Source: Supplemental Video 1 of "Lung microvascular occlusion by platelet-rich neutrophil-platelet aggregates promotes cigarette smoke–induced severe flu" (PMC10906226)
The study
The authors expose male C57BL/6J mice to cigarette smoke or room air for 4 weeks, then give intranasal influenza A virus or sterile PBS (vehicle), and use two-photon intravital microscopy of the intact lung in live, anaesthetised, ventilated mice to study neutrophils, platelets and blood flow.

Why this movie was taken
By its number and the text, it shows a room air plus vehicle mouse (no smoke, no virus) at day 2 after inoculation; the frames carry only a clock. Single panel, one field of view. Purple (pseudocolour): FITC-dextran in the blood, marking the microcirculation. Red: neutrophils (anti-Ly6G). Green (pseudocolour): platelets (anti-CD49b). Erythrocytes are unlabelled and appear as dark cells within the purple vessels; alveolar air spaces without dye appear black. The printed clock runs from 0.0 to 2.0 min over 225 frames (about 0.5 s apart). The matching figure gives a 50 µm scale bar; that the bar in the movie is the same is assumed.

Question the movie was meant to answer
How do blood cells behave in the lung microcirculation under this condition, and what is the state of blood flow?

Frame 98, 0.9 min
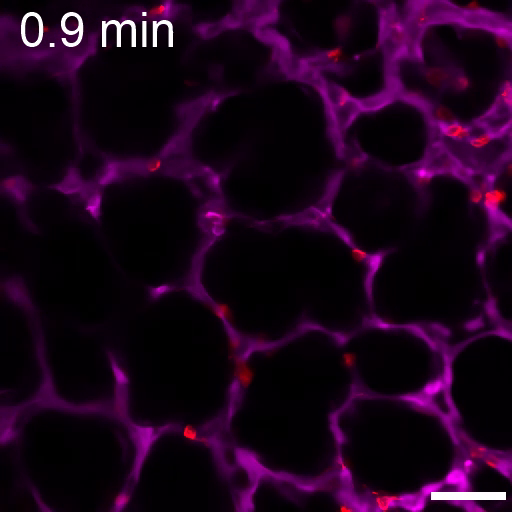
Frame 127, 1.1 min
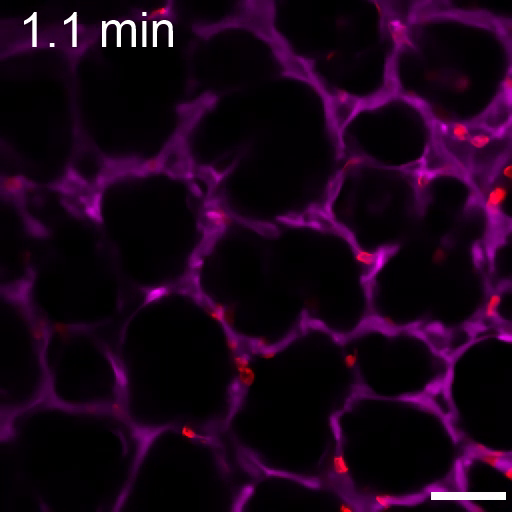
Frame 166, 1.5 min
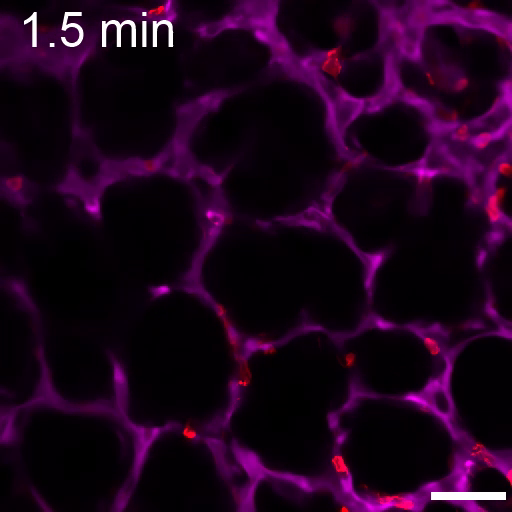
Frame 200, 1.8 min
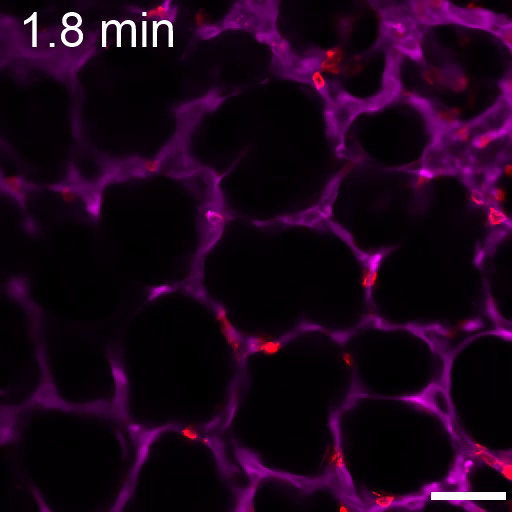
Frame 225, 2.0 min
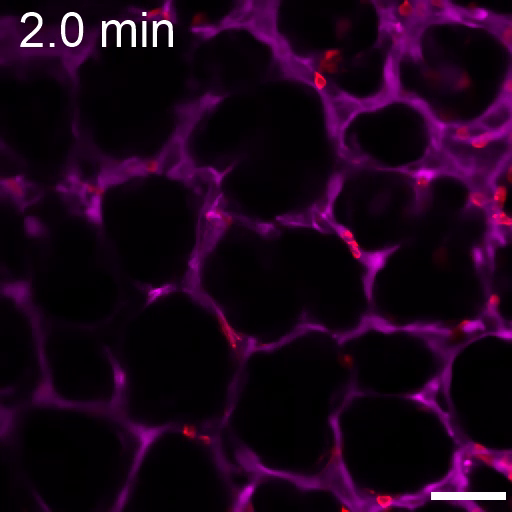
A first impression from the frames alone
Neutrophil signal shifts one way along a septum and then the other before the group clears. Frames (kymograph): after more than a minute of a nearly fixed band, the lower edge of the Ly6G signal moves down the line by roughly 10 µm (if the bar is 50 µm) around frames 150-175. It then shifts back up, and the last signal slopes upward and leaves near frame 197. The reversal is larger than the roughly 9 s focus flicker that affected the same band earlier without such displacement. Inference: passive squeezing by steady one-way flow would not readily give a reversal. Crawling, a local pressure or flow reversal as neighbouring plugs clear, or two different cells moving in turn could. Cause uncertain.

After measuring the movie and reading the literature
Lodged lung neutrophils shift back, then leave
In one spot in one healthy mouse lung, the edge of a small group of lodged neutrophils moved about 6 micrometres one way, returned within about 11 seconds, and then left the other way, while the surrounding tissue stayed put; whether one cell made the whole trip is not settled.

What could not be tested comes first: blood direction in this septum is unreadable at 0.54 s per frame, there is one optical plane, and the event is single (1 septum, 1 movie). The movement is seen; its cause is not.

In this room-air, vehicle-treated lung a small group of neutrophils sits in a septal capillary just below a three-way junction. For about 165 frames (88 s) its lower edge stays 22-24 µm from the junction (sd about 1 µm), though the image brightens and dims every 17.5 frames. The edge goes to 30 µm by frame 171, drifts back to about 25 µm by 190, and runs to the junction by 199. The reversal is 5.3-6.7 µm with 5 of 5 thresholds, 1.6-2.3 times the largest in frames 1-145; the first reader's 10 µm is high. Septal landmarks stay within 0.2 µm median, the dye peak below within 1 µm, and phase-averaged images agree. Against this, a centroid track in the same cluster reversed 5.6 µm at frames 57-111, and 5 of 66 tracks exceeded 5 µm, so only the edge measure separates the event from focus and merging.

At least two cells are present by 122-142. The upper one stretches to the junction and enters the right arm at 153-154. The lower one rounds up, then lengthens downward at 166-171 with a red strand to the left arm. More red passes to the right arm at 177-178 and 191, of unclear origin, and the lower cell reaches the junction at 194-198. The 2 of 2 cells followed out of the septum went up, so the downward step looks retrograde; the left-arm strand argues that cells may also enter from above. I infer a passive shift as neighbours leave and arrive. The step (1.9 µm/s) and exit (5-7 µm/s) are much faster than the roughly 5 µm/min crawling plotted for RA+Flu, but elongation could mimic displacement, and a relay of overlapping cells is not excluded, with defocus at 160-167 and 176-183.

No clean repeat was found in Video 2, the only usable other movie; Videos 3 and 4 are too short. The paper says of this movie only that cells transit rapidly, shows one still, and measures crawling only in cells present over 5 min. Its own upstream-crawling neutrophil is the nearest known case; retention by deformation and neutrophil trains are known. What remains new is one brief back-step before release, expected of plugs in a branching mesh. Interest is modest.

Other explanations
1. Two or more cells in turn, so the edge reversal is not one cell's path (about 30%). For: at least two cells, strand at 168-173, new upper piece at 183-190, defocused gaps. Against: edge moves gradually (24, 26.7, 28, 27.3, 28.7, 30 µm) and no cell is seen approaching from below. First reader's own refutation test (separate tracks each one-way) could not be completed.
2. Active shape change or crawling (about 20%). For: the lower cell visibly elongates, slow return at 0.4 µm/s. Against: even the return is about 5 times faster than the paper's crawling.
3. Drift, focus or ventilation artefact (under 5%). Against: checks. For: centroid track with similar reversal in the quiet period.
4. Platelet aggregate (under 2%): no green-only pixels in this movie.

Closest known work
PMC10906226 (source, opened in passages) is nearest: neutrophil crawling opposite to blood flow in lung capillaries; differs in being slow (10 min), one-way, platelet-bound and in smoke+flu.
PMC7145899 (opened in passages): review; neutrophils deform and are retained in alveolar capillaries. Same retention; no reversal in passages found.
PMC12077900 (opened in passages): neutrophil 'trains' impede lung capillary flow after kidney injury. Same stacking; no back-step in passages found.
PMC5234697 (opened in passages): red cells trapped in cross-branches of capillary-network chips; no reversal found.
PMC12126238 (opened, two irrelevant passages; abstract) and PMC13419584 (opened, two passages): neutrophil deformation in lung capillaries; no reversal found.
Left as new: one brief (about 11 s) back-and-return of lodged neutrophils before release in a vehicle mouse.

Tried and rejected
Drift, focus beat, repeated frames, dye bleed into red (unmixed with R/B about 1). Whole-field centroid tracking was dominated by crowding and focus and gave no usable rate; it flagged this cluster in the quiet period too. By-eye check of 6 candidates, 3 per movie, gave no clean repeat. Edge values after frame 200 are noise on an empty septum.

